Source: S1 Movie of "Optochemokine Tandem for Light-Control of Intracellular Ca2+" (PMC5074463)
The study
The authors fused the chemokine receptor CXCR4, YFP and the blue-light-gated, calcium-permeable channel CatCh into one protein. It is designed to be taken up into endosomes when the CXCR4 ligand SDF1 is added. They test its uptake and its channel function in cultured cells.

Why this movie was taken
It is part of the calcium imaging. An NG108-15 cell (mouse neuroblastoma x rat glioma hybrid) expresses the fusion protein (by the methods, a D156C channel variant) and was pre-treated with SDF1 and loaded with the calcium dye rhod2-AM. It is filmed in calcium-free solution with the CXCR4 blocker AMD3100. Left: rhod2 (red to yellow-white, brighter with more calcium; mean-filtered, logarithmic intensity scale). Right: YFP of the fusion protein (green). Dotted outlines are not labelled; by a related figure they are probably the nucleus (large) and one endosome (small). The 488 nm and 555 nm lasers scan together, so imaging itself delivers blue light. Methods give one scan per 2 s; "12.5 fps" is probably playback speed. No clock. Scale bar 10 µm.

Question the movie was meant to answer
Does rhod2 signal change in endosomes and in the rest of the cell during blue-light scanning, and if so, where and how?

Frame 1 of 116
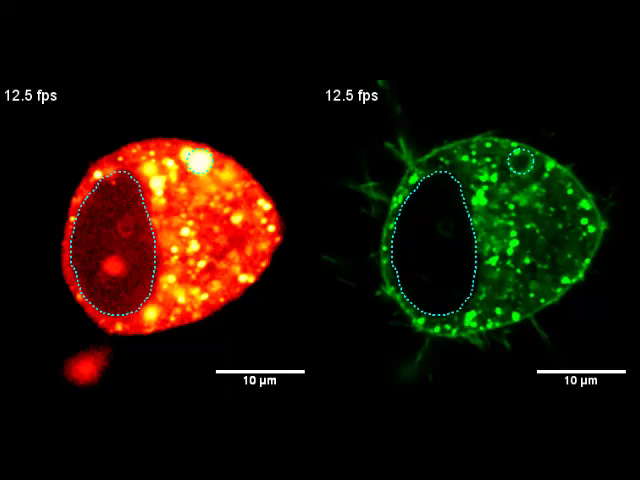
This NG108-15 cell carries a light-gated, calcium-permeable channel fused to CXCR4, so SDF1 should pull the channel from the surface into endosomes. YFP supports a mixed distribution: the protein sits in many cytoplasmic puncta, probably endosomes, but also lines the plasma membrane and its thin protrusions. An endosome's lumen corresponds to the cell exterior, so opening the channel there should let stored calcium leak into the cytosol. In other work, D156C variants close very slowly, so brief scans could keep channels open. Calcium-free medium removes the inward gradient at the surface, leaving internal stores as the likely source of any rise, while AMD3100 limits receptor signalling.

At the start, rhod2 is brightest in vesicles, including the outlined one, moderate in cytoplasm and low in the nucleus apart from a bright body, probably a nucleolus binding dye. Vesicle brightness may reflect high calcium, but also trapped dye, and the log scale prevents direct comparison. The outlined vesicle has little YFP inside and only patches near its rim, so its channel content is uncertain. This frame already involved blue light, so it is not a strict dark baseline. The test is whether vesicles lose signal as cytosol and nucleus gain it.

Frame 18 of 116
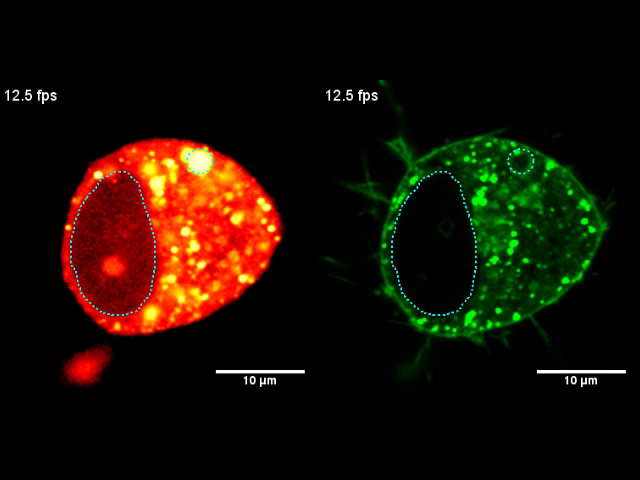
The nucleus reports a rise in free calcium that begins with the first scans. Its rhod2 signal climbs steadily from about 13% to 16% of the display scale, and the presumed nucleolus climbs with it. Only seven new images separate these frames, because each is held for two or three movie frames, so the rise takes about 14 s at 2 s per scan. The nucleoplasm has no endosomes of its own, and small ions cross nuclear pores, so it can follow cytosolic calcium with less interference from bright vesicles. A smooth climb fits a channel that stays open between scans better than a sudden release, but dye escaping from vesicles into the nucleus would look similar.

The likely stores barely change. The outlined vesicle and the large vesicles near it dim by only a few percent of the scale; if their dye is saturated, early calcium loss would stay hidden. Several small bodies in the cytoplasm away from the nucleus brighten in place, perhaps mitochondria or other vesicles taking up calcium. No wave crosses the cytoplasm. A small vesicle beside the nucleus slides about 1 µm along the cell margin, and YFP keeps its pattern. A faint ring inside the nucleus, seen in both channels, is probably a nuclear-envelope fold; it loses rhod2 contrast as the nucleoplasm brightens.

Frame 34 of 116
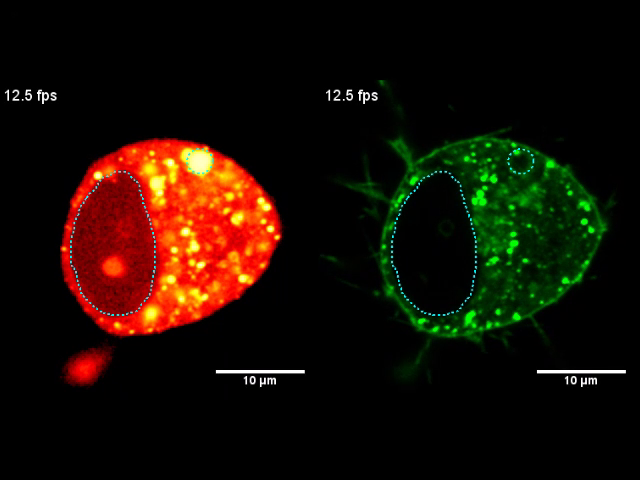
The nucleus continues the rhod2 rise of the previous interval, somewhat more slowly. Its nucleoplasm gains about another 2% of the display scale and the presumed nucleolus brightens with it, over seven further scans or about 14 s at 2 s per scan. A smooth, decelerating climb supports a steady leak into the cytosol and nucleus; slow movement of dye into the nucleus remains possible.

The large vesicles now begin to lose signal. The outlined one falls by about 3% of the scale, while a vesicle touching it and two others between it and the nucleus fall by 4 to 5%. Their losses are still small, as expected if trapped rhod2 is near saturation and hides the first part of a calcium loss. Some small bodies farther from the nucleus keep brightening in place, so rhod2 signal is not simply bleaching across the cell. No wave crosses the cytoplasm.

Membrane traffic is still active: the small vesicle beside the nucleus slides about 2.4 µm along the cell margin, mostly in the second half, probably on microtubules. YFP fades a little but otherwise keeps its distribution. The intranuclear ring remains clear in YFP while its rhod2 contrast stays lower than at the start, so the structure persists and the brighter nucleoplasm probably masks it.

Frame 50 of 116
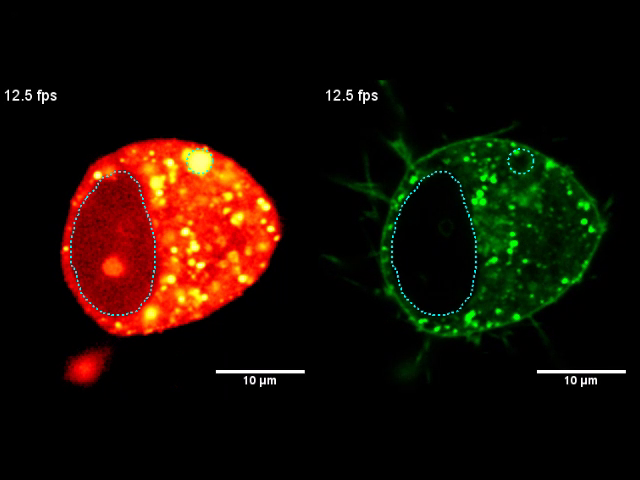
The large vesicles are now losing rhod2 signal quickly, as a light-opened channel in their membrane should make them do. The outlined vesicle falls by about 7% of the display scale, more than twice its drop in either earlier interval, while its size and position hold. The vesicle touching it and two between it and the nucleus fall in parallel by a similar amount, so the loss belongs to a group of compartments and is not a focus change in one. An early lag followed by a faster fall would fit dye that stays saturated until lumenal calcium drops toward its range, because rhod2 has an affinity near 0.6 µM in vitro (PMC8818789). Dye that is self-quenched and then escapes could also lag.

The nucleoplasm still rises, but more slowly than before. Opposite trends fit calcium moving from vesicles to cytosol and nucleus, and argue against uniform bleaching. Most small vesicles dim only slightly and no cytoplasmic wave appears, so release is slow and uneven. The outlined vesicle's sparse rim YFP leaves its channel content uncertain. The small vesicle beside the nucleus now only shifts back and forth along the margin, as if its transport has paused. YFP fades in place without redistributing.

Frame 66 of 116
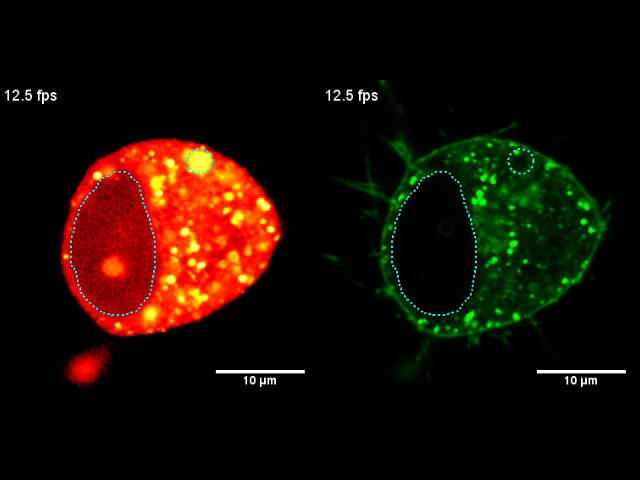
The large vesicles keep draining rhod2 signal at full pace, which makes a fall in their calcium more likely than a passing focus shift. The outlined vesicle's lumen dims evenly by another 7% of the display scale, and the vesicle touching it and two nearer the nucleus fall by the same amount. Its outline and position hold, so it has not visibly burst, shrunk or fused. The nucleoplasm and presumed nucleolus gain about 1%, still rising but more slowly than at the start. This divergence continues to fit calcium leaking into the cytosol, with the nucleus following. Dye leaving the vesicles could give the same pattern.

The vesicles that dim most are not the ones richest in YFP. Many small YFP-rich puncta lie where rhod2-bright vesicles change only modestly, and the outlined vesicle's rim still carries little YFP, so dimming does not simply track channel abundance; dye near saturation could hide losses in the others. The small vesicle beside the nucleus resumes transport for just under 1 µm along the margin early on, then stalls.

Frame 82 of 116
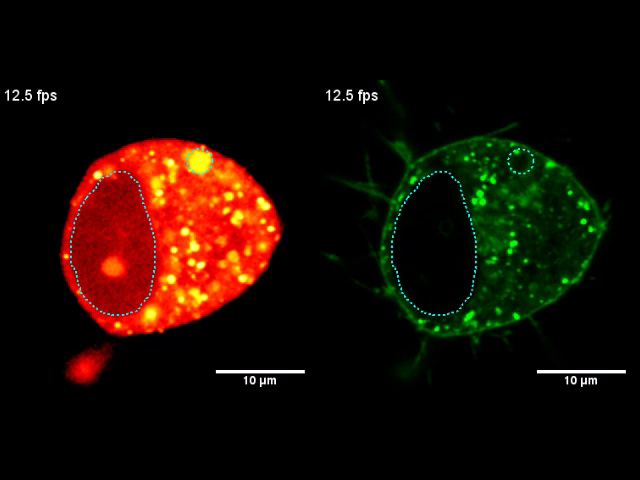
The cell is not yet at a steady state: the outlined vesicle keeps losing rhod2 signal as fast as before, by about 7% of the display scale over seven scans, or about 14 s at 2 s per scan. One large vesicle between it and the nucleus falls equally fast. The vesicle touching it slows, and another near the nucleus levels off close to the brightness of the surrounding cytoplasm. Vesicles running down at different times fit separate stores that empty through their own membranes, each slowing as its gradient shrinks, though dye escape would look the same.

The nucleoplasm and presumed nucleolus now gain under 1% of the scale, so nuclear calcium is approaching a plateau while the store side is still falling. Pumps, mitochondria and buffers may take up what leaks, or the remaining loss may be too small to register. No wave crosses the cytoplasm, so the cell shows no regenerative store release. The small vesicle beside the nucleus stays parked. YFP puncta shift only slightly and fade along with the surface label, so channel distribution is unchanged. A bright spot on the rhod2-labelled body outside the cell appears briefly and vanishes, probably passing material rather than a calcium signal.

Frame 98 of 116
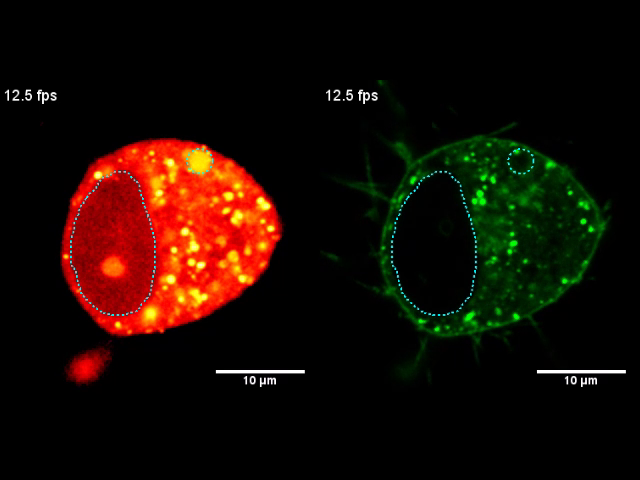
The outlined vesicle continues its rhod2 loss, now a little more slowly. Its lumen dims steadily through the interval by about 5% of the display scale, while its outline and position stay fixed. One large vesicle nearer the nucleus also falls by about 4%, the vesicle touching the outlined one by about 2%, and the one that had levelled off stays level. A slowing shared by these vesicles fits calcium leaving intact compartments as their gradients shrink. Slow dye loss could also produce it, and some bleaching may contribute, since the rhod2-labelled body outside the cell is fading too.

The nucleoplasm gains slightly less than 1% of the scale, so nuclear calcium has not stopped rising but lags far behind the vesicles' loss. The vesicles' calcium may be small against the whole cell volume, or cytosolic buffers, pumps and mitochondria may absorb it. Small vesicles dim only modestly and no wave crosses the cytoplasm, so release remains local and uneven. YFP puncta and surface label keep their places while fading together, giving no sign that channel movement drives the dimming.

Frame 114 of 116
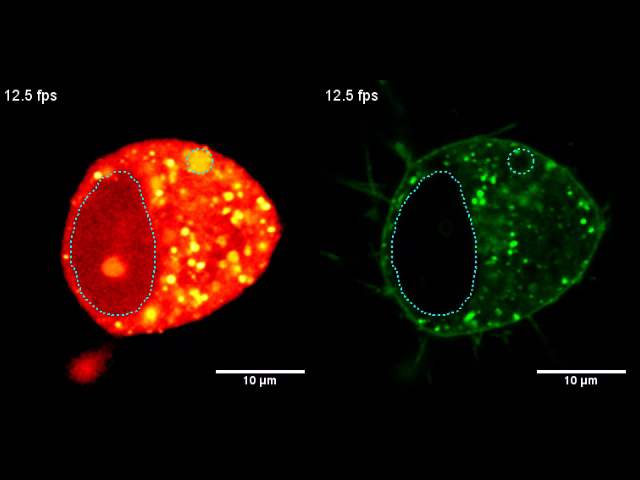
The outlined vesicle is still losing rhod2 signal, but at about half the recent pace, and ends near 60% of the display scale with its size and position unchanged. The other large vesicles have almost stopped falling. A slowing decline is what an intact compartment should show as its calcium runs down. The outlined vesicle remains brighter than the cytoplasm, so it still holds dye, calcium or both. The nucleoplasm gains well under 1%, so nuclear calcium is close to a plateau, with clearance nearly balancing whatever still leaks in. Most small vesicles remain distinct though slightly dimmer, and no wave crosses the cytoplasm. YFP keeps its pattern while fading; the rhod2-labelled body outside the cell fades too, so some bleaching or drift may add to the late losses.

Across the movie, four large vesicles lose signal together, slowly at first, then fast, then slowly again, while the nucleus rises fastest at the start and keeps creeping up. That fits light-opened channels releasing endosomal calcium into the cytosol if saturated dye hides the early loss. The outlined vesicle carries little rim YFP, and without a dark baseline or a channel-free cell, dye escape remains possible.

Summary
SDF1 should carry the CXCR4–YFP–CatCh fusion into endosomes, whose lumen can hold calcium. Scanning light should then open the channel and let calcium leak into the cytosol, and from there through nuclear pores. In another ChR2 background, a D156C variant kept C. elegans muscle contracted for minutes after light, against under a second for CatCh (PMC5794093), so repeated scans probably give a sustained leak. The file holds 50 distinct images, so it covers about 98 s at 2 s per scan.

In this NG108-15 cell the nucleoplasm rises smoothly from about 13% to 22% of the display scale, with more than half of the gain by frame 34 (about 28 s). The outlined vesicle, probably an endosome about 3 µm wide, falls continuously from about 95% to 60%: slowly to frame 34, fastest between frames 34 and 82 (about 28 to 70 s), then more slowly. Three other large vesicles, one touching it, fall with a similar course. Most small vesicles dim modestly, while some small bodies farther from the nucleus brighten. YFP keeps its pattern but fades by about 40% in the cytoplasm and 45% at the surface, most likely by bleaching. No wave or abrupt release appears. AMD3100 and calcium-free medium make receptor signalling and surface influx less likely sources.

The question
Yes, rhod2 signal changes during scanning. It falls in the outlined vesicle and three other large vesicles (frame 1 against 66 and 114) and rises in the nucleus (frame 1 against 34, then more slowly to the end). The dimmer cytoplasm between vesicles does not rise; it falls slightly, most near the nucleus, perhaps because haze from large vesicles or bleaching hides a small gain. Opposite trends argue against uniform bleaching and fit calcium moving from endosomes to cytosol and nucleus. The nucleus leads and the large vesicles' fastest loss follows, which fits a leak if lumenal dye starts saturated. This does not prove that the channel did it: no dark baseline or channel-free cell is shown, the outlined vesicle has little rim YFP, and dye escaping from vesicles could produce both changes.

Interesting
Vesicles differ in response: four large ones dim strongly while most small ones dim little, and among 25 bright vesicles the change shows no relation to local YFP. They may differ in calcium, pH, size or organelle type, or dye saturation may hide losses. I am sure of the difference, not its cause. Rab5, Rab7 and LAMP1 markers with a ratiometric lumenal calcium sensor would test it.

Several small bodies away from the nucleus brighten in place, many of them fastest early, like the nucleus. They could be mitochondria taking up released calcium, since rhod2 is positively charged and driven into mitochondria (PMC8818789), but dye moving there or a slow focus change would look alike. Confidence is moderate in the rise and low in the identity; a mitochondrial marker and a uniporter blocker would test it.

A ring about 1.5 µm wide inside the nuclear outline persists in YFP, while its rhod2 contrast fades as the nucleoplasm brightens. It could be a nuclear-envelope invagination, a structure known to store calcium and release it into the nucleoplasm (PMC9243388). Confidence is low to moderate; z-stacks with lamin and ER markers would show whether it connects to the envelope.

